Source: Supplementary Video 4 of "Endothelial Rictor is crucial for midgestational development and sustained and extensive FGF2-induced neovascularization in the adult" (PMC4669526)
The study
The authors delete Rictor, an essential component of the mTORC2 kinase complex, in mouse endothelium and test what it does in development and in vessel responses to wounding and to the growth factor FGF2.

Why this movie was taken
It belongs to the dorsal skinfold chamber experiments in living adult mice, where the microvasculature of the striated skin muscle (panniculus carnosus) is viewed through a window. Skin was removed from the back of the chamber and the defect sealed with matrigel containing FGF2 (1.5 µg/ml) and heparin; this is day 7 after sealing. Grey signal is injected FITC-labelled 70 kDa dextran, which marks blood plasma in perfused vessels. Intravital fluorescence video, 10× objective; a printed label reads 399.96 µm, but its bar is not visible in the frames seen. No clock is printed. Control and tamoxifen-induced, endothelial-specific Rictor knockout mice are both included, probably one after the other (control first, as stated for Video 1; not stated for this file).

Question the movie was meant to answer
What do the vessels and their arrangement look like after 7 days of FGF2, with and without endothelial Rictor?

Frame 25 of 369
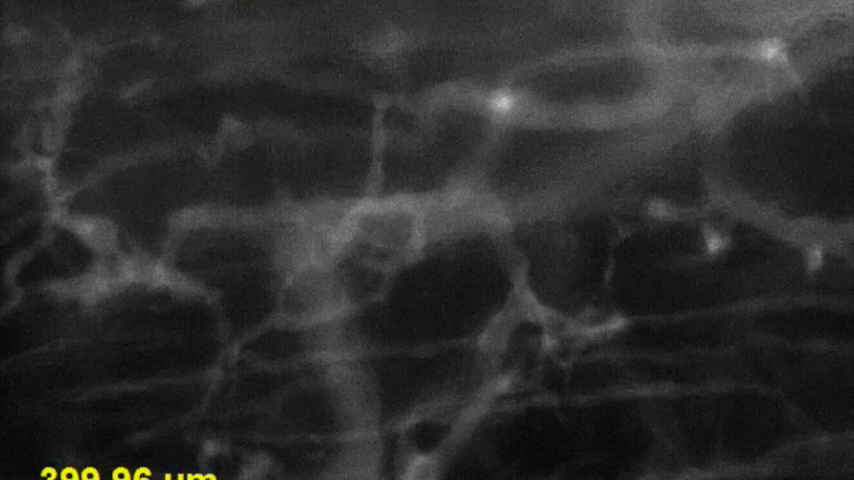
Endothelial cells line a microvascular bed in the skin muscle, where arterioles normally feed thin capillaries running along the muscle fibres and venules drain them. FGF2 in the matrigel, with heparin stabilising its binding to endothelial FGF receptors, should push these cells to migrate, divide and remodel. Rictor matters because mTORC2 phosphorylates Akt and some PKC isoforms, linking growth-factor signals to survival and the cytoskeleton. The experiment asks whether the FGF2 response needs it in endothelium.

After seven days the network is perfused, since the plasma dextran fills it, but its order is mixed. Fine, nearly parallel capillaries persist, probably following muscle fibres, while wide, irregular vessels cross them and join through loops and angled branches, including a small ring on a broad trunk. This fits FGF2-driven remodelling, although no earlier time point shows which vessels are new. Short, blunt, bright stubs beside a wider vessel may be plasma-filled sprouts; vessels turning along the viewing axis or focal leakage could look the same. The diffuse haze may be deeper vessels or escaped dextran, so it does not establish leakiness. Dextran would also miss unperfused sprouts. The genotype is unlabelled; control is probable from the expected order.

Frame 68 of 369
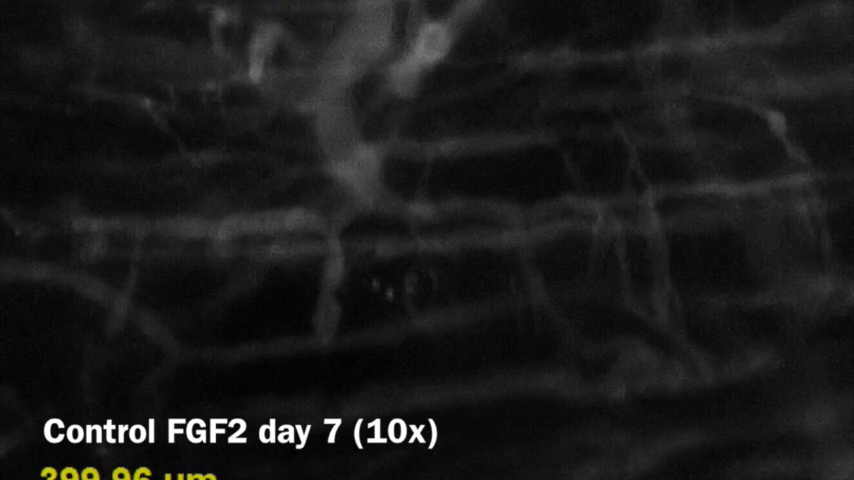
The label now confirms this is a control mouse, so these endothelial cells retain Rictor and can signal through mTORC2. The view travels along the tissue, so the differences are between places, not growth over time.

The broad trunk from the irregular region narrows to a bright junction, where long, nearly parallel capillaries and a short side branch join it. It is probably a venule collecting from the muscle bed, though without a readable flow direction an arteriole remains possible. Beside it, a swollen vessel seems to end bluntly; it could be a sprout or dilated segment, or it may dive out of focus.

Farther along, fibre-aligned capillaries dominate, tied together by thin oblique cross-links, and the haze is weaker. FGF2 remodelling may therefore be local, perhaps strongest where growth factor reaches the vessels, but the position of the matrigel is not marked. The cross-links could equally be normal capillary anastomoses.

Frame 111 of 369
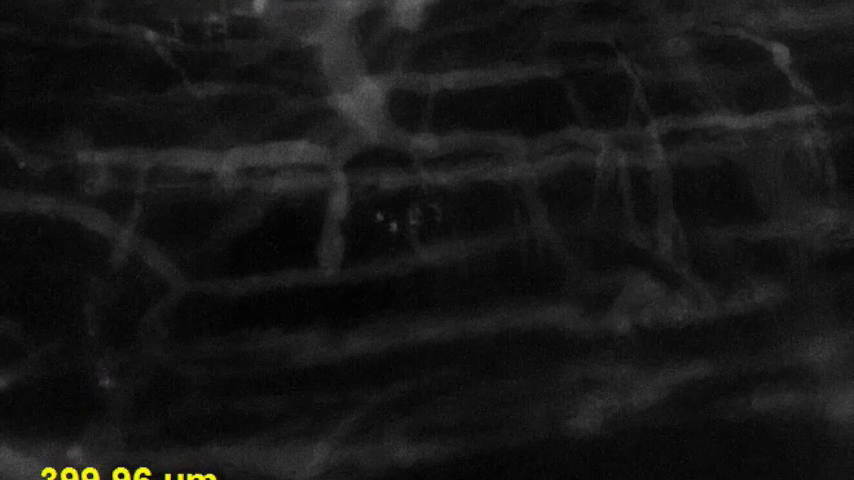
The control bed's architecture holds steady here: after a small shift of the view, every branch point keeps its place relative to its neighbours. That is expected, because endothelial sprouting and remodelling take hours to days, so day 7 is read from form rather than motion.

The steady view shows how the control capillaries connect. A vessel forks into a fibre-aligned capillary and a fainter branch, while the short side branch below the trunk runs across the fibres to the next capillary, swelling at its far end. It probably bridges the two and offers plasma an alternative route, but a blind sprout overlying that capillary would look similar. Such bridges could come from FGF2-driven sprouting and fusion, or be normal anastomoses.

Small bright specks between vessels stay put, so they are not carried by flow; dextran taken up by perivascular macrophages is one guess, autofluorescent debris another. Surrounding haze does not visibly build up, although this interval is too short to exclude slow leakage.

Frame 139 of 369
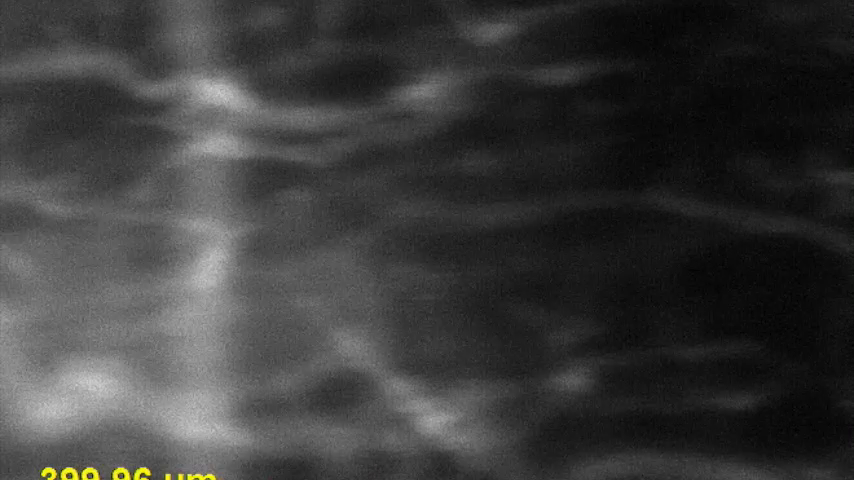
The control microvasculature changes character over a short distance: the ordered capillaries give way to wider, unevenly filled vessels in a bright, hazy region. The forked capillary can be followed all the way across, so this is continuous tissue in the same mouse, and the brightening is a difference in place, not a burst of leakage.

That capillary fades toward a broad, straight band lying across the fibres. The band keeps its place in the tissue and looks softer than the winding vessels crossing it, so it is probably a deeper venule or arteriole; a smear from very bright plasma could contribute. The capillary may connect with it, but no junction is clear. Nearby, a lumpy oblique vessel brightens unevenly, which fits irregular, remodelled lumens or overlapping loops.

This supports a patchy FGF2 response, perhaps strongest near the matrigel. The haze may be escaped dextran, as expected of immature endothelial junctions, or out-of-focus plasma below; the blur here prevents a choice.

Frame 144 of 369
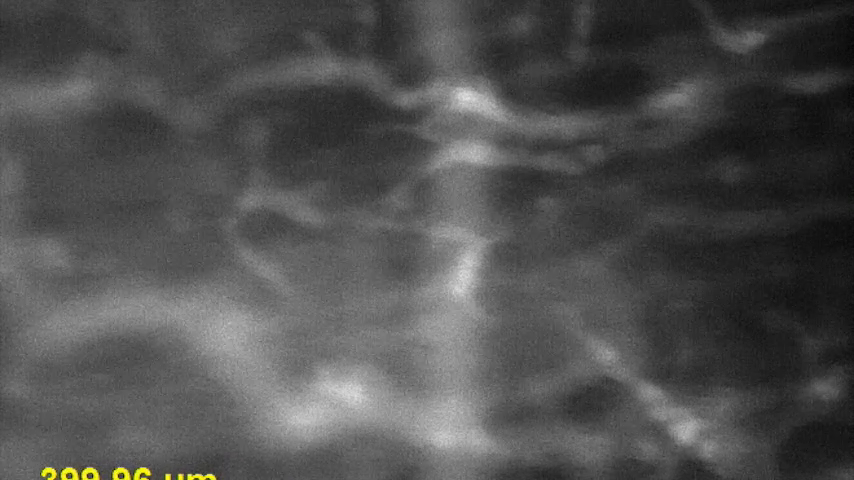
The control vessels themselves do not visibly change: the same junctions and crossings slide past together, so this is more of the established day-7 network rather than new growth. With less smearing by movement, the newly entered tissue shows two kinds of vessel side by side. A thin vessel runs toward the broad band, and its far end splits into an upward limb and a curved limb that fades out among the wider vessels. Such hooked, cross-fibre branching is unlike the parallel capillaries and fits FGF2-driven sprouting. The fading limb may be a perfused sprout, although it could simply dive deeper, and dextran cannot show whether a tip cell leads it.

Next to it, a wide, winding vessel joins or overlaps the lumpy bright region near the band. Its soft outline suggests a deeper, enlarged vessel, probably a venule. Some of the haze therefore likely comes from plasma still inside it, which weakens the case for leakage without excluding it.

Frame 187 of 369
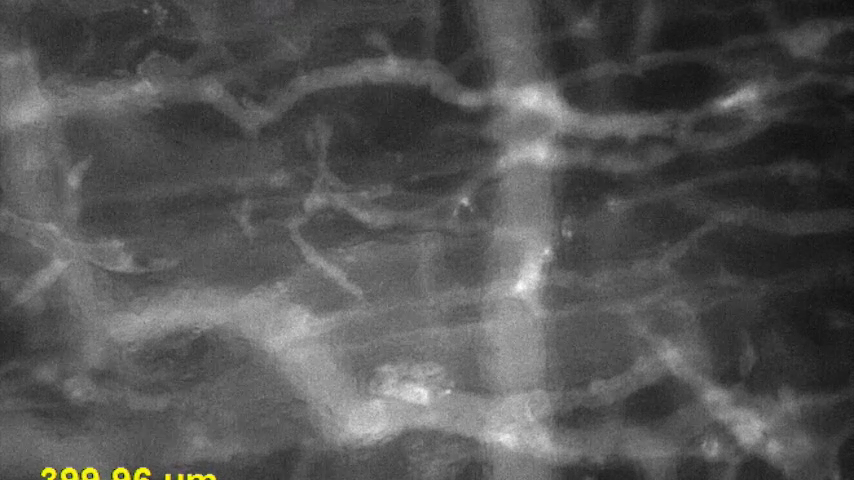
The control bed turns out to be layered, and its vessels have not grown here: the same junctions and crossings persist as the focus moves to another depth. Part of the earlier haze resolves into fine, fibre-aligned capillaries passing the wide, winding vessel, so much of that signal was plasma inside vessels; some leakage remains possible.

The winding vessel is broad and continuous, probably an enlarged venule. The lumpy bright patch beside it is a compact, knotted mass, perhaps a coiled capillary tuft from FGF2-driven growth, or cells that have taken up dextran. The hooked vessel keeps short limbs that still seem to end bluntly in sharper focus, which strengthens the sprout reading, although the lower limb ends close to a thin capillary and may join it.

The straight band gains clearer edges and leans slightly, favouring a real large vessel over a smear. Ordered capillaries and irregular vessels thus coexist at one site, so patchiness is partly a matter of depth.

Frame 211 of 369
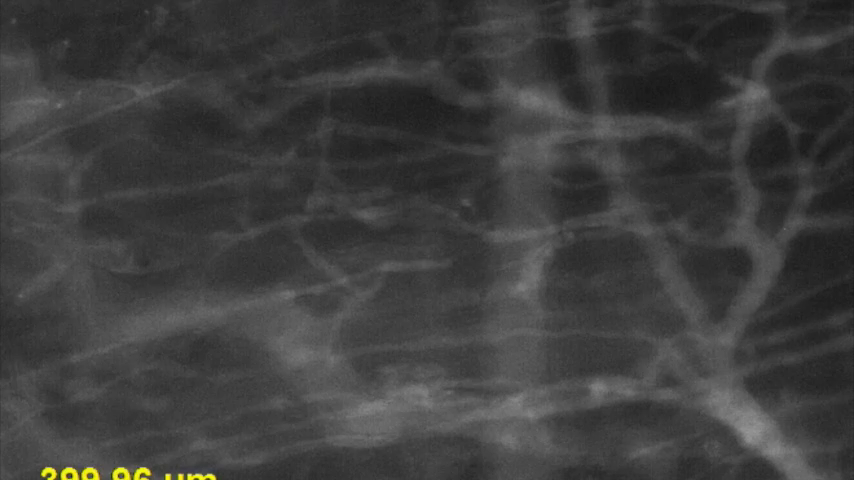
The control vessels show no remodelling here. They hold their form, then fade in place without blurring while a different network appears through them. That looks more like a cross-fade between recordings than a focus change or a loss of perfusion, though a focus shift at the same site cannot be fully excluded. The hooked vessel's lower limb now seems to continue into new branches, but this may be mere superposition, so it does not settle whether the limb is a blind sprout.

The incoming bed has a clearer hierarchy: two tapering vessels converge on a broad trunk, with fine side branches, some looping between them, and thin capillaries running past. This is probably a venule collecting from the capillaries, although an arteriole could branch the same way without a visible flow direction. If this is the Rictor-deleted mouse, its vessels are at least perfused, but no genotype is legible. The lower haze cannot yet be read as reduced leakage, because mixing and exposure affect it.

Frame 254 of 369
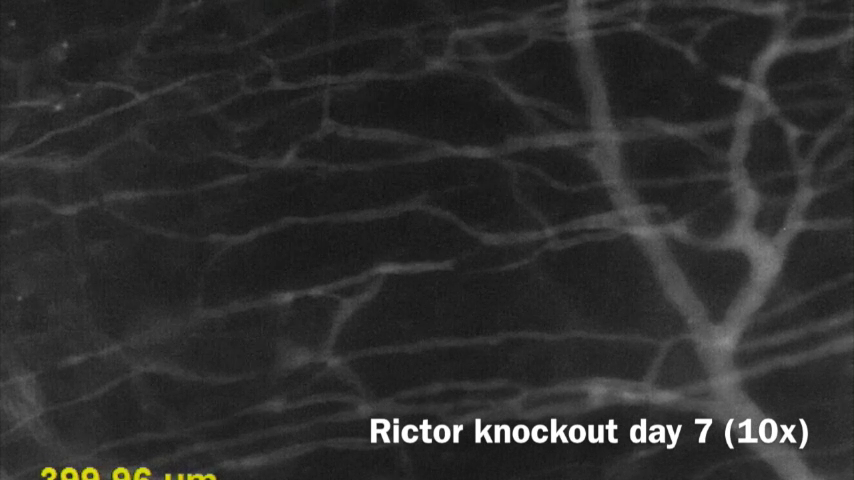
These endothelial cells lack Rictor, as the label now confirms, yet they keep a perfused, ordered muscle bed seven days after FGF2. Long, thin capillaries run nearly parallel with a few oblique links, and several reach the forked trunk, some through short side branches or narrow loops. None of the control's wide, winding vessels or knotted masses appear, and the tissue between capillaries is dark. This fits a weakened remodelling response, probably because FGF2 receptors cannot signal through mTORC2 to Akt and PKC, while established vessels persist without it. One field cannot prove that: distance from the matrigel, depth and exposure could also differ.

The network does not change once the control has faded, so the cross-fade reading was right, and the branches seemingly joined to the control's hooked limb belong to this bed. One bright capillary ends abruptly beside a fainter, thinner one heading for the trunk. It may be a blind sprout, or continue through a narrowed or deeper segment.

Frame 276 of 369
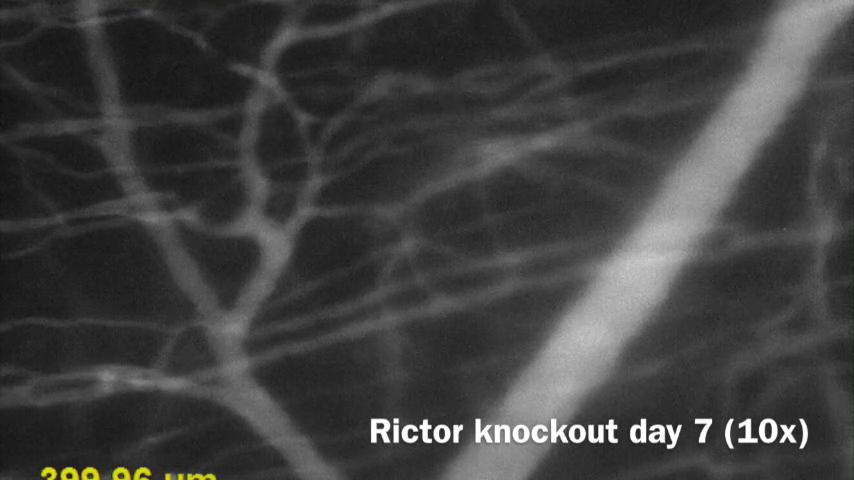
The Rictor-deficient bed keeps its form here: the forked trunk and its side branches hold their arrangement as the view travels to neighbouring tissue. That tissue contains a much larger vessel, straight and smooth-edged, with plasma filling it evenly. Its brightness mainly reflects a thicker column of dextran, so it need not mean faster flow or leakage. It is probably an established collecting venule, although an arteriole remains possible without a flow direction. It and the trunk converge toward the edge of the view and may join beyond it.

Fine capillaries reach this vessel and reappear on its far side, and their signal seems to add to its own at the crossing, so they probably pass over or under it.

The earlier picture of a uniformly ordered, dark bed needs softening. Hazier, oblique cross-links lie between the two large vessels, and an irregular vessel crosses the fibres beyond. Without Rictor, some branching is therefore present, but whether FGF2 induced it or it is normal anastomosis cannot be told.

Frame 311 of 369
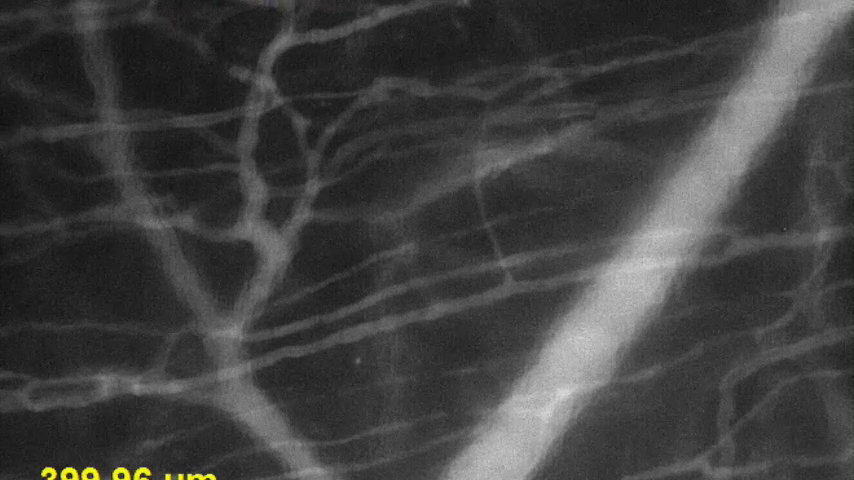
The Rictor-deficient bed is layered too, and it keeps its perfused pattern with no visible growth: the field holds still while focus moves to another depth. The fine capillaries sharpen as the large vessel's edges soften, so the two lie in different planes. Two capillaries stay distinct across that vessel and join just beyond it, which strengthens the view that they pass over or under rather than drain into it there.

Much of the haze between the large vessels resolves into fibre-aligned capillaries, while some of the earlier oblique links fade with their own plane. A very thin connection now runs across the fibres to a capillary, and a curved vessel bends sharply beyond the large one. Beside the trunk, a blurred segment opens into a narrow, slit-like loop. It might come from vessel splitting (intussusception), but normal anastomosis looks the same. Loss of Rictor therefore leaves a connected network with some loops and bends, and depth must be matched before comparing it with the control.

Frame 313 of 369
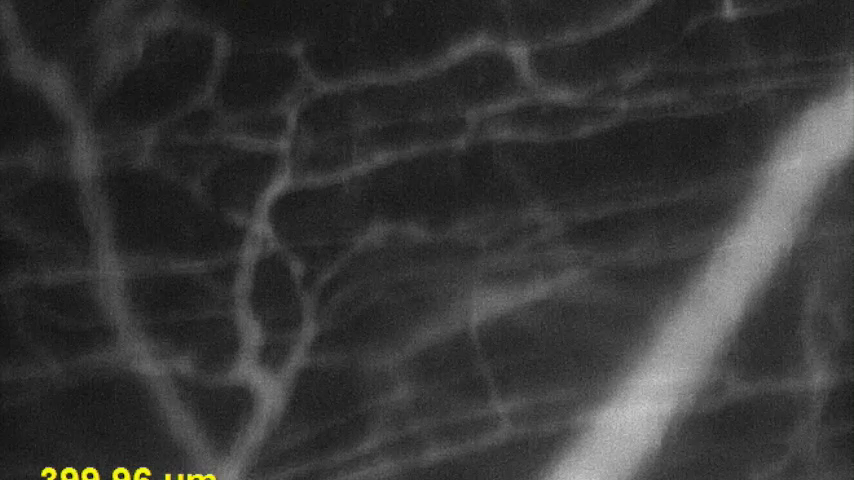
The Rictor-deficient network does not remodel here. The fibre-aligned capillaries almost vanish and return within moments, while the trunk's limbs and the large vessel, which run mostly across the fibres, persist as smears. Loss that depends on orientation means the tissue is sliding across the fibre axis, so perfusion has not failed. The same fork and thin cross-fibre link then reappear, displaced together.

The new tissue shows how the forked vessel branches farther out. One limb joins a long fibre-aligned capillary, then narrows to a small junction with a second, winding vessel. A short, thick bridge ties that vessel to the next capillary, probably giving plasma parallel routes. Beside the other limb, a hazier vessel arches over and connects through angled branches, forming an irregular arcade.

Arterioles form anastomosing arcades in normal skin muscle, as shown in hamster skinfold chambers [PMC6345695], but this one could also reflect FGF2-driven branching that persists without Rictor. The earlier contrast with the control's winding vessels therefore needs weakening: any loss of response looks partial or local. I see no clear blind-ended sprout.

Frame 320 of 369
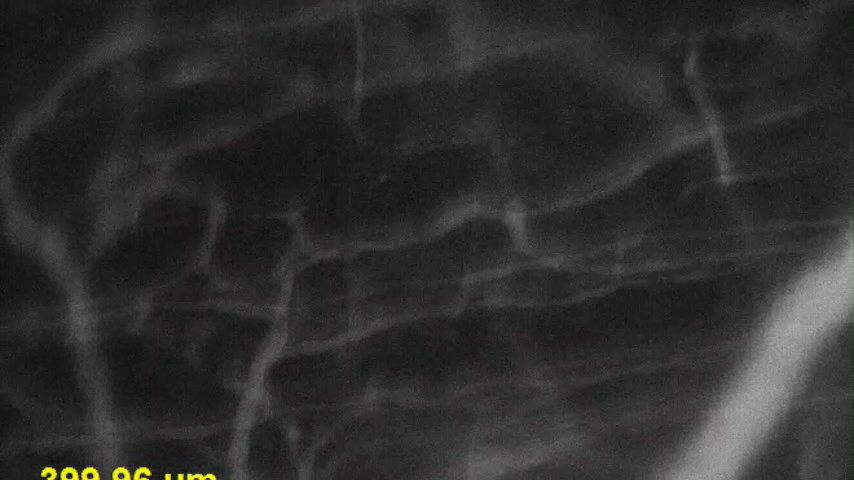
The Rictor-deficient vessels do not remodel here; their branch points keep the same arrangement as the tissue slides across the fibre axis in bursts. In each burst the fibre-aligned capillaries smear while cross-fibre vessels stay crisper, so at the last moment the difference between them reflects movement and does not show that they lie at different depths. The forked trunk's outer limb seems to curve round and continue along the fibres, beside the arcade. Together they border patches with little plasma signal, which could be sparse capillary supply, vessels without plasma flow or vessels out of focus.

A short, bright vessel crosses the long winding capillary and meets a thinner one at a small knob. In the steadier moments a faint line continues beyond the knob, so it is probably a junction or a place where the lumen turns out of the plane; a blind sprout is less likely. A fine cross-fibre vessel farther out also seems to stop, but a faint link suggests it continues.

The large vessel, earlier called straight, bends toward the fibre direction. Capillary signal again crosses it as distinct lines, supporting passage over or under. Cross-fibre branching thus persists without Rictor, though FGF2 need not have caused it.

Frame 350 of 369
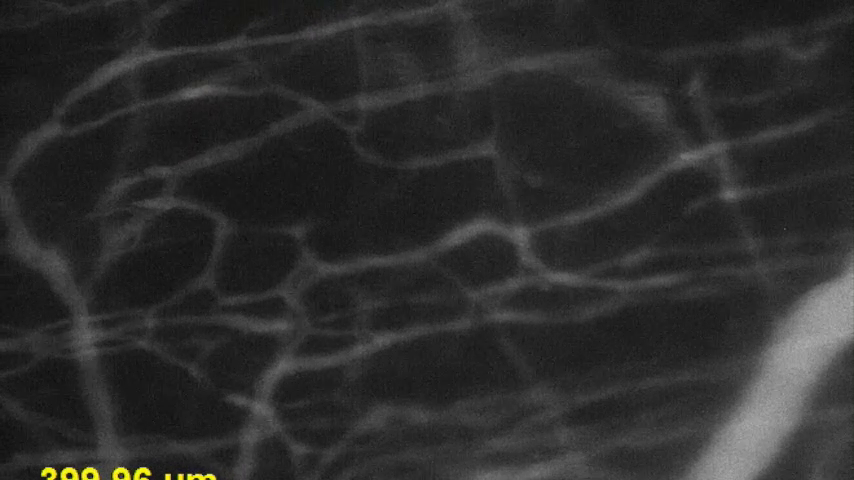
The Rictor-deficient network shows no growth; with the field almost still, refocusing reveals how its layers connect. Several apparent endings resolve. The fine cross-fibre vessel meets a capillary that curves through the once-empty upper gap to another cross-link, so part of that gap held perfused vessels out of focus. The knob is not a blind end: a thin lumen continues beyond it toward the large vessel, though whether it joins or passes by is unclear. It runs roughly parallel to another thin oblique link, suggesting a sparse second set of capillaries crossing the fibre-aligned ones.

Near the fork, short vessels close into a small mesh, next to a frayed cluster of fine strands that could be a remodelled tuft or overlapping capillaries. The large vessel's edge sharpens as the capillaries crossing it blur, again separating their planes.

Endothelium without Rictor thus supports a looped, perfused bed. This further weakens the simple ordered-versus-irregular contrast, but does not show whether FGF2 induced these loops.

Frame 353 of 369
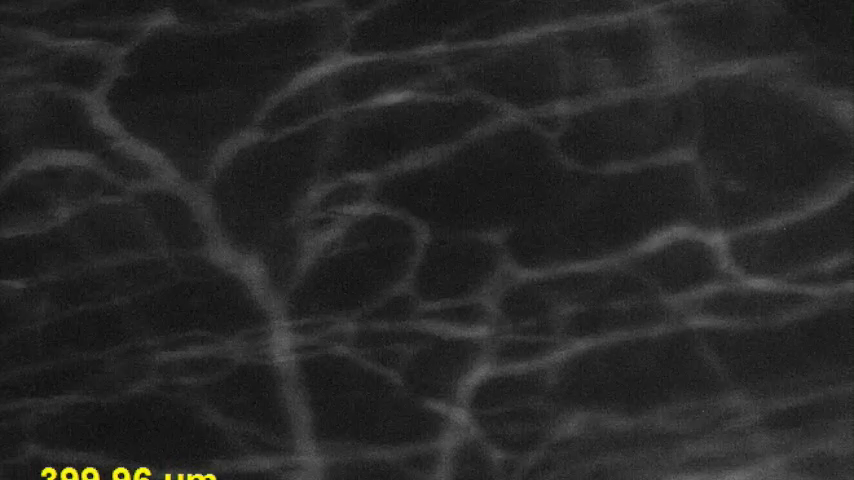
The Rictor-deficient bed keeps its form, with the mesh, frayed cluster and winding capillary unchanged relative to one another, but newly entered tissue shows that its trunk serves a wider territory. My earlier description of the outer limb curving into a fibre-aligned capillary was incomplete: that curve is one side branch, and the trunk itself continues obliquely and forks again farther out. An arching vessel joins it from the opposite side. This graded tree is probably a venule gathering capillaries from both sides, though without flow direction a feeding arteriole remains possible.

A bundle of fine fibre-aligned capillaries reappears beyond the trunk, so at least some probably pass over or under it. On the way, cross-fibre segments smear and dim more than fibre-aligned ones, then every vessel returns, so the dimming comes from tissue sliding along the fibres rather than lost perfusion.

Endothelium without Rictor thus supports a branching hierarchy and local loops together. The tapering tree looks like established architecture, so FGF2-driven remodelling need not explain it.

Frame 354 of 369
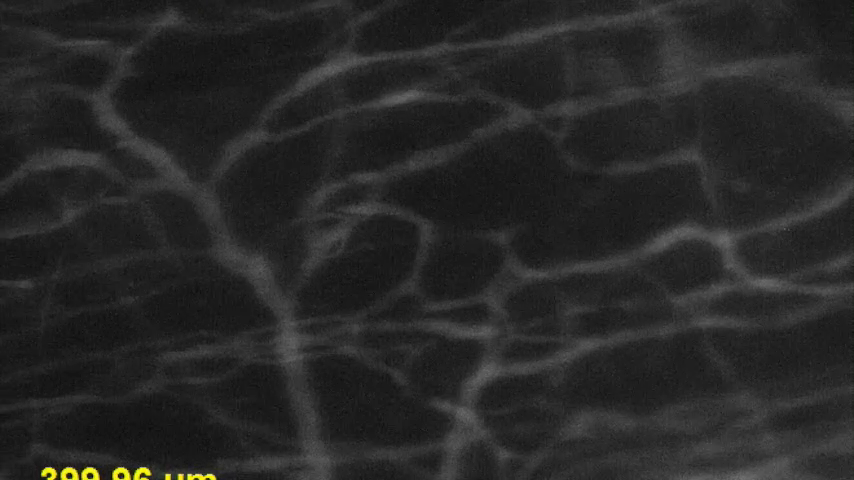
The Rictor-deficient vessels do not change over this single-frame step; the whole network shifts together and sharpens slightly, which helps only in tracing connections.

The frayed cluster narrows toward the trunk and probably drains into or is fed by it, while an arching capillary leaves its other end, turns back and sends a limb to the fibre-aligned bundle. Plasma may therefore have a looped side route beside the trunk, although the bundle's lines remain distinct where they cross, so this limb may pass the trunk without joining it. A tiny curl at the cluster's edge is now a little clearer. It could be a fine loop from remodelling, but overlapping strands would look the same.

Below the bundle, an oblique capillary fades just short of a stub on the winding vessel. The two line up, so a thin or out-of-plane lumen probably links them, and a blind sprout is less likely.

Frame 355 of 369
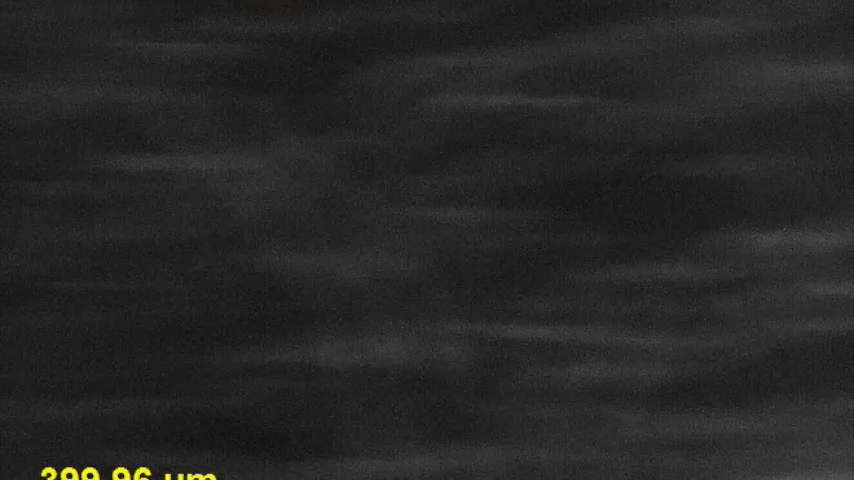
The Rictor-deficient bed almost certainly stays perfused and unchanged here; it is moving too fast along the fibre axis for its vessels to be resolved. The trunk and other cross-fibre segments spread into a dim haze, while segments that already ran along the direction of travel survive as streaks. The arching capillary, the crest of the arcade and the fibre-aligned bundle each leave a streak at about the same level across the fibres, all displaced the same way. Collapse, constriction or halted flow would not shift every vessel together within one frame, nor spare them by orientation. The movement is probably the observer travelling to new tissue, although a breath or muscle twitch cannot be excluded.

The apparent parallel order is therefore not capillary architecture, and the haze is not escaped dextran. This moment adds nothing about the FGF2 response without Rictor, and leaves the loops and links described earlier untested.

